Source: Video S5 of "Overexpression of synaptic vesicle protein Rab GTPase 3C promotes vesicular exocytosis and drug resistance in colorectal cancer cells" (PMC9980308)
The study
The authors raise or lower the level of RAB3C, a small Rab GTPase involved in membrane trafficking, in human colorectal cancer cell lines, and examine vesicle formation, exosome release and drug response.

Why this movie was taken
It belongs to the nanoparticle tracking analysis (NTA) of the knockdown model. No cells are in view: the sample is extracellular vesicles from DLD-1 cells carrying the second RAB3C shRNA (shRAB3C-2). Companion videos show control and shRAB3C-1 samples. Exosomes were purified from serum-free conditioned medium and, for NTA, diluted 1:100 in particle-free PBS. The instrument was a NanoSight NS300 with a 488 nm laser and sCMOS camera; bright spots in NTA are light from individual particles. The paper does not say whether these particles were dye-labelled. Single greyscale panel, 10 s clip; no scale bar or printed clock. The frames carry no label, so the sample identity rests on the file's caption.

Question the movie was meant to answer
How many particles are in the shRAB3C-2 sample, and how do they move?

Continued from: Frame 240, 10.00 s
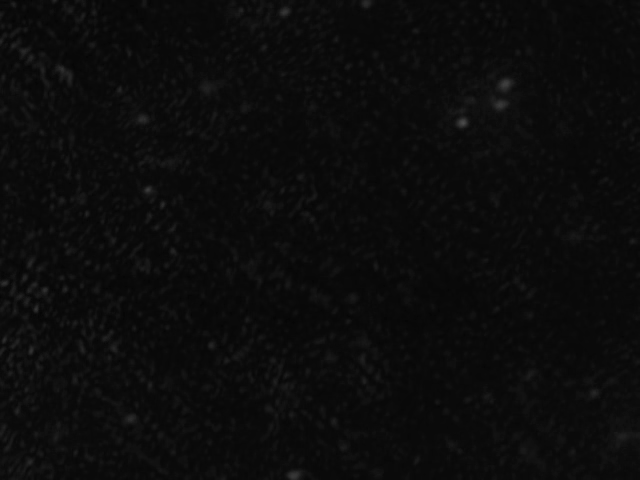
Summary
Colorectal cancer cells release exosomes when multivesicular endosomes fuse with the plasma membrane; RAB3C may help carriers reach or fuse there. This movie begins after that step: particles purified from RAB3C-depleted DLD-1 medium, presumably mostly vesicles, move in buffer, driven by water-molecule impacts. They stay sparse from 0.00 to 10.00 s, with individual paths that wander, stall and reverse. The central particle fades by 3.31 s, while others appear elsewhere, most likely through exchange across the focal layer. Far-side particles gather at 2.64 s and disperse by 3.31 s. Another pair overlaps at 8.20 s, separates by 9.46 s and remains close at 10.00 s; no lasting fusion is supported. A slow shared drift accompanies the diffusion: averaged over all tracked steps, particles rise by about 2% of the field height per second and move more slowly toward the grainy side, while the fixed grain does not move. Over half a second each particle's random steps exceed this drift, so single paths hide it; over the whole clip it adds up to nearly a fifth of the field height.

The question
The movie answers this partly. It contains few particles: about five clear and ten fainter ones at 0.00 s, five clear ones at 3.31 s, and roughly ten distinguishable at 10.00 s; about nine are trackable at a time on average. They move mainly by diffusion, shown by independent turns, changing gaps and a spread that grows steadily with time, with weak upward drift throughout most of the clip. At one fixed brightness cut-off, the companion shRAB3C-1 clip has about twelve trackable particles and the control about thirty-three. The control clip is brighter overall, however, with a background about 1.6 times higher and brief flashes. Raising its cut-off in proportion leaves about fourteen, and raising it 2.5-fold leaves about eight. The direction fits fewer vesicles after knockdown, but these clips alone cannot establish it without equal settings, replicates, illuminated volume and normalisation to cell number.

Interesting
First, particles remain in the knockdown sample. If they are vesicles, residual RAB3C or other routes may sustain release; raising RAB3C in colon cancer cells also raised RAB3B, RAB26 and RAB27A (PMC5547507), so several exocytic Rabs are available. Confidence is high that particles are present, low about their origin. CD63/CD81 labelling, detergent sensitivity, unconditioned-medium blanks and a RAB3C knockout with rescue would test this.

Second, two far-side particles stay close from 8.20 to 10.00 s while their gap changes. A flexible tether or brief adhesion is possible, but chance proximity is equally plausible; confidence in binding is low. Two-colour labelling, further dilution, longer tracking and cryo-electron microscopy could distinguish them.

Third, these particles spread about 1.4 times faster than those in the control clip and about 1.8 times faster than those in the shRAB3C-1 clip. Since NTA reads faster diffusion as smaller size (PMC3280380), this could mean smaller vesicles, if temperature, viscosity and magnification match. But the two knockdown samples lie on opposite sides of the control, so a common RAB3C effect on size is not supported. Within this clip, dim particles do not spread faster than bright ones overall, so brightness is a poor guide to size, probably because depth also alters it. Confidence is moderate in the difference between clips and low in its cause. Calibrated, drift-corrected tracks from replicate preparations, with beads run at the same temperature, would test it.

